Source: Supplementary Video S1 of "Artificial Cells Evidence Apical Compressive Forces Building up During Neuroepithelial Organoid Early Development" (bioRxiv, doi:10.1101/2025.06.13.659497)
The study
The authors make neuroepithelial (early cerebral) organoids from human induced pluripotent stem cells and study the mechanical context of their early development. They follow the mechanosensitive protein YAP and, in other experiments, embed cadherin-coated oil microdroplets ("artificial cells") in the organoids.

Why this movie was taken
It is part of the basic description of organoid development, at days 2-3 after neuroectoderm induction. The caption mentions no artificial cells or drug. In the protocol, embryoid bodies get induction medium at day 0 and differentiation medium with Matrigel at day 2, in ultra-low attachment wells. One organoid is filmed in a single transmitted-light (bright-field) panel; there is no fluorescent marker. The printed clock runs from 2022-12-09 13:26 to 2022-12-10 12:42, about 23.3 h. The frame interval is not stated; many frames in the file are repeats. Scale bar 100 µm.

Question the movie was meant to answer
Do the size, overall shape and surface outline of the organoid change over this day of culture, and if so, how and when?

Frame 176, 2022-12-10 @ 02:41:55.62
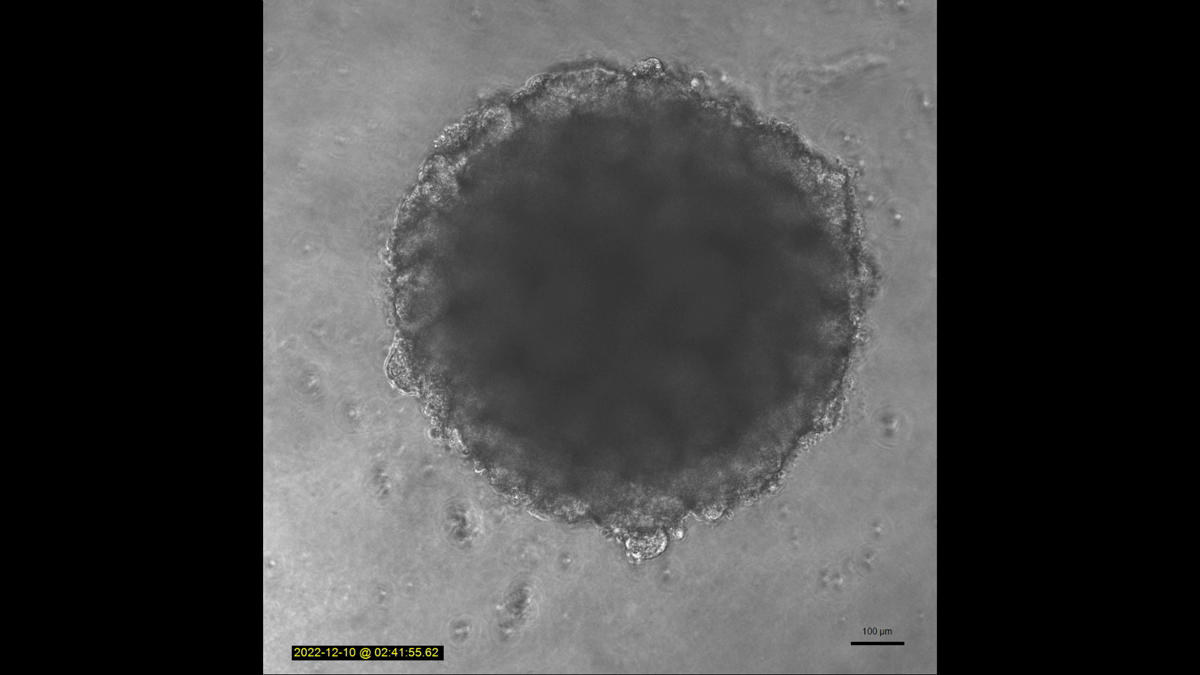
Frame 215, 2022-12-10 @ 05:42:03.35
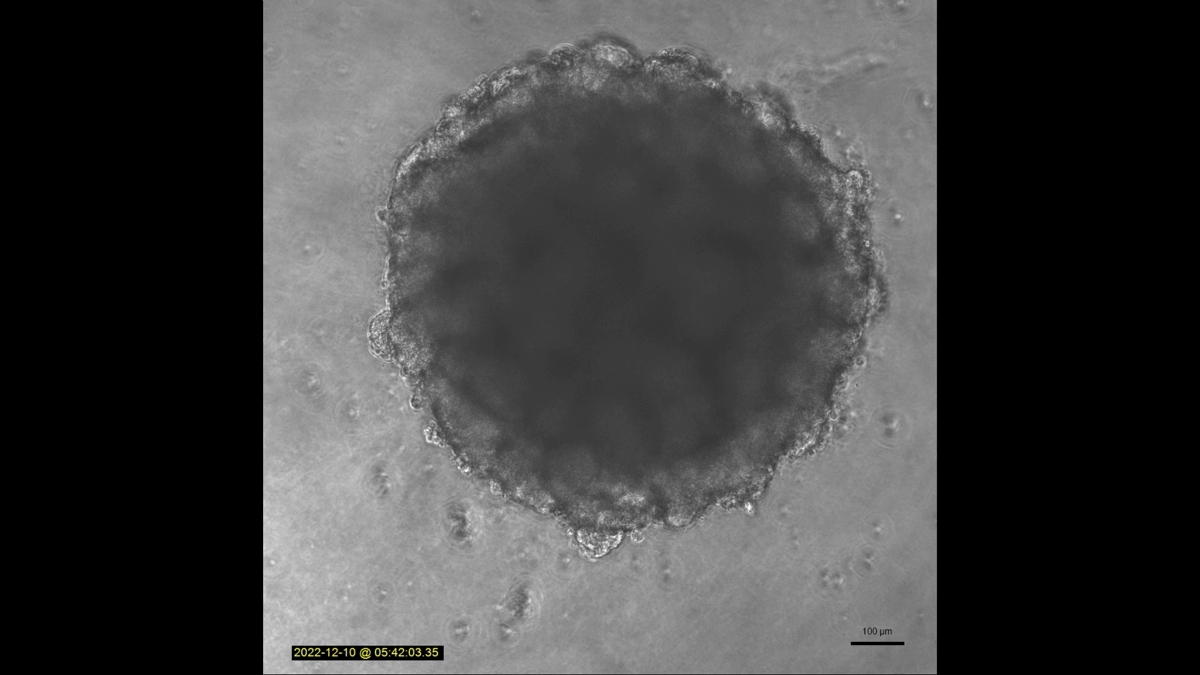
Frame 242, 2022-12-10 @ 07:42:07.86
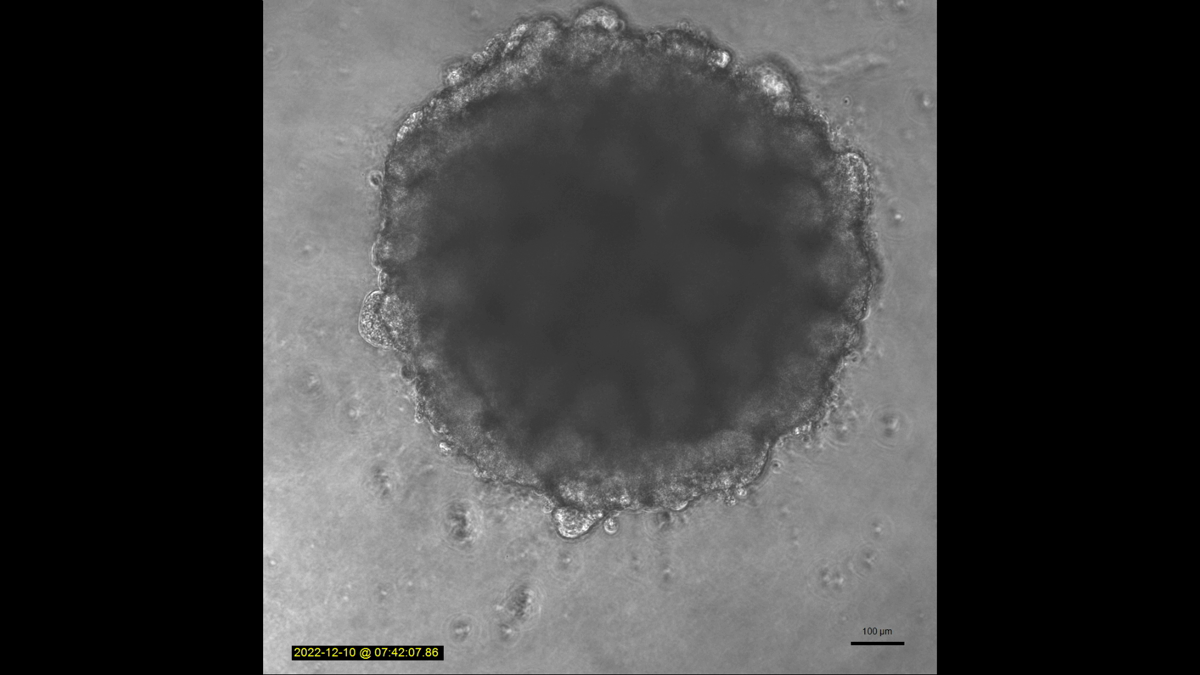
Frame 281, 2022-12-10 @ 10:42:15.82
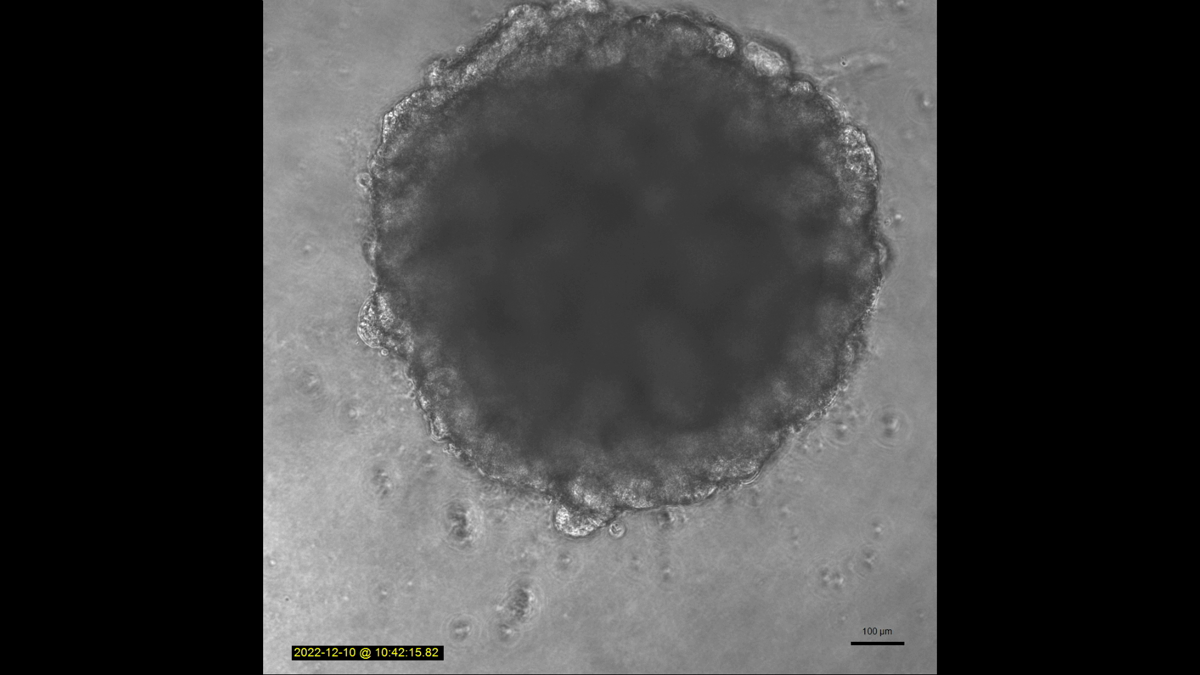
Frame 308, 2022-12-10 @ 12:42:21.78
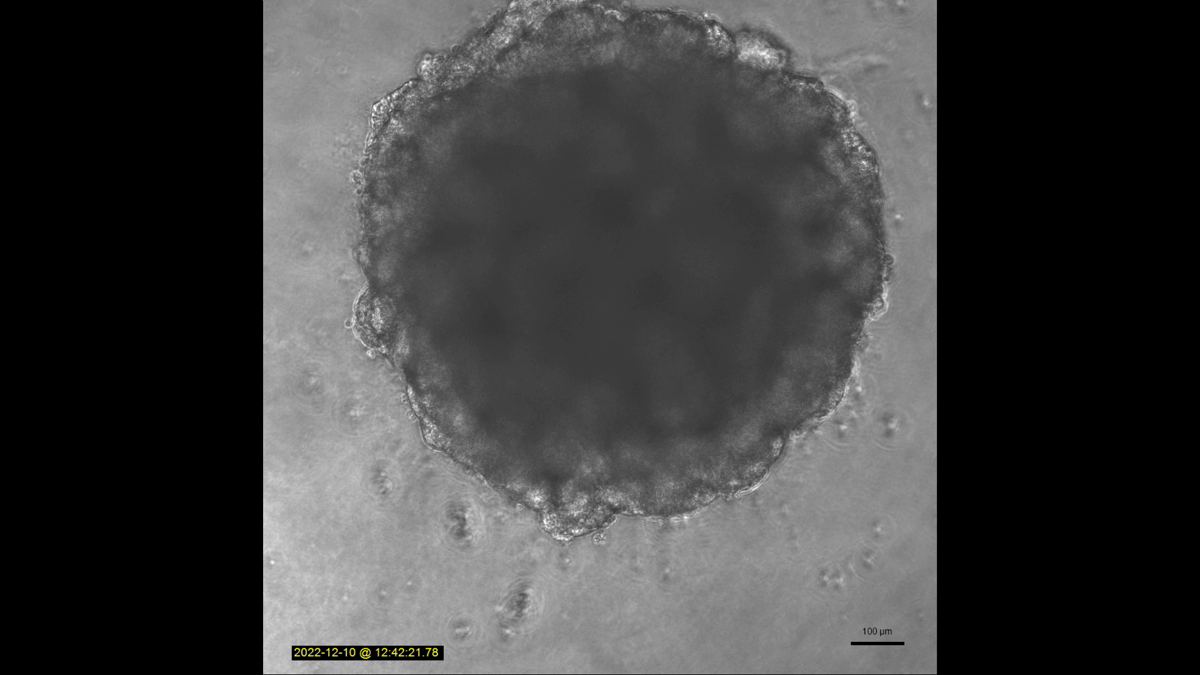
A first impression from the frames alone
Outer tissue holds discrete rounded domains that persist for about 11 h. In the close-ups, pale rounded patches separated by darker gaps sit under the right rim by about 01:11, earlier than the notes emphasise. At least one, low on the right flank, can be followed by eye to the end. It keeps roughly its place relative to its neighbours while the organoid turns one way and back and the surface knobs change shape. From about 07:42 some patches have a thin dark curved border (clear near frames 246-272). Surface scallops are transient, but these units look stable, so they could be the first neuroepithelial domains or rosette-like units, patterned before any bud shows in the outline. Thickness variation in a lobed rim could look the same.

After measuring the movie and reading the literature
Pale units persist inside young brain organoid's edge
On one side of one early human brain organoid, four of six pale rounded patches beneath the edge kept their places for the last 11.5 hours filmed; they may be the neural rosettes the authors show in stained samples, but the movie cannot identify them.

Two things cannot be said from this movie. No marker shows what the pale patches are. Whether they precede buds is untested: my patch-to-bulge measure found nothing in S1, but it also found nothing in S2, where lobes are plain.

Human neuroepithelial organoids start as compact spheres and then form many small neuroepithelia, each around its own apical centre. The first reader saw pale rounded patches beneath the right edge of one organoid and suggested that they were the first such units.

The observation holds on that flank. The movie has 94 distinct images about 15 minutes apart. After straightening the edge and removing the organoid's turning, 4 of 6 patches present at 11.75 h could be followed to the end at 23.25 h, moving 1.5 degrees or less; none was in randomly rotated data. The pattern follows the tissue, since removing the turning raises its 11 h correlation from 0.21 to 0.42, and there is no sign of a focus or lighting cause. Contrast rises from about 10 h. Mean spacing is 94-139 um.

Several results limit this. None of 7 left-flank patches was followed to the end, four being lost together at a probable alignment jump. Matching only the first and last patterns gave p values from 0.012 to 0.17 depending on the start and end images. The rim pattern correlates as long as the patches do (0.45 at 11 h), although 0 of 4 single rim peaks lasted to the end. One outline lobe lasted 6 h. So the contrast between a fleeting surface and stable inner units is weaker than described.

The rosette reading is an inference from stained samples. The paper shows ZO1 foci at day 1 and closed rings at day 3 and counts about 50 rosettes per organoid; other day 3 images, of particle-seeded organoids, show irregular streaks. Lobes above or below focus remain a real rival, because the brief dark arc near frame 245 looks like out-of-focus lobes in S2.

A persistent inner pattern recurs in S2 and S4, though single patches were not followed there.

The authors cite this movie for the onset of multiple neuroepithelia without tracking patches. Light-sheet work has already followed cavitation, lumen growth and fusion, and fixed samples link a bright rim and cavitation spots to rosette formation. What remains is a bright-field lifetime for four patches. A ZO1 reporter filmed with bright-field would identify them.

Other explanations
1. Surface lobes above or below focus seen in projection, without separate inner units (about 27%). For: the dark arc resembles the edges of out-of-focus lobes in S2; the rim pattern correlates as long as the patches (0.45 and 0.42 at 11 h); same-time patch-outline r is mostly positive, 0.04-0.41. Against: single rim peaks were not followed to the end (0 of 4, against 4 of 6 patches). Out-of-plane lobes need not show in the outline, so this is not excluded. 
2. Stable density, cell-death or aggregation differences unrelated to neuroepithelium (about 10%). For: no marker. Against: contrast grows, and stability was lower in the first half (0.31 at 4 h against 0.64). 
3. Focus, lighting or filter artefact (about 3%). Against: background 131-134 after the start and lower-left debris sharpness 2.1-2.6 throughout; the upper-right box rises after 18 h, most likely because the organoid enters it; turn correction improves the match.

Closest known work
Nearest: PMC12390842 (opened, passages). Light-sheet imaging of brain organoids every 30 min for 188 h: cavitation spots from day 5 become lumens surrounded by neuroepithelium; lumen number rises from 3.7 to 13.4, then falls to 5.4 by fusion. Same: multiple internal units followed live at neural induction with Matrigel. Differs: fluorescence, resolved lumens, fusion counted. What is left as new here is only a bright-field lifetime for four patches of unproven identity. 
PMC10646563 (opened, passages): bright rim as a sign that neuroepithelium formation has started, cavitation spots at D10 as likely starts of rosette lumina, budding later with Matrigel; fixed time points, no tracking. 
PMC10776236 (opened, passages): Matrigel dose and morphology; no unit tracking in the passages read. 
PMC4608579 and PMC6205811 (listings only, not opened): live imaging of neural rosettes, and multiple rosettes as separate morphogenesis centres.

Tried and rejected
First rim trace followed the dark core; discarded. Second attempt raised an error. Third trace worked but smooths over small lobes and sits inside the largest, so outline counts are conservative. Camera-fixed pattern and focus change: rejected. Patch-to-bulge prediction: withdrawn as a test because its positive control failed in S2 and was not above null in S4. Tracks of 9 h or less from the first linking method were not used, since rotated data reach 9 h. End-point matching has little power with 6-7 peaks; its printout was cut off, so following of single peaks was re-run. Left-flank tracking broke at 17.25 h and was not repaired.

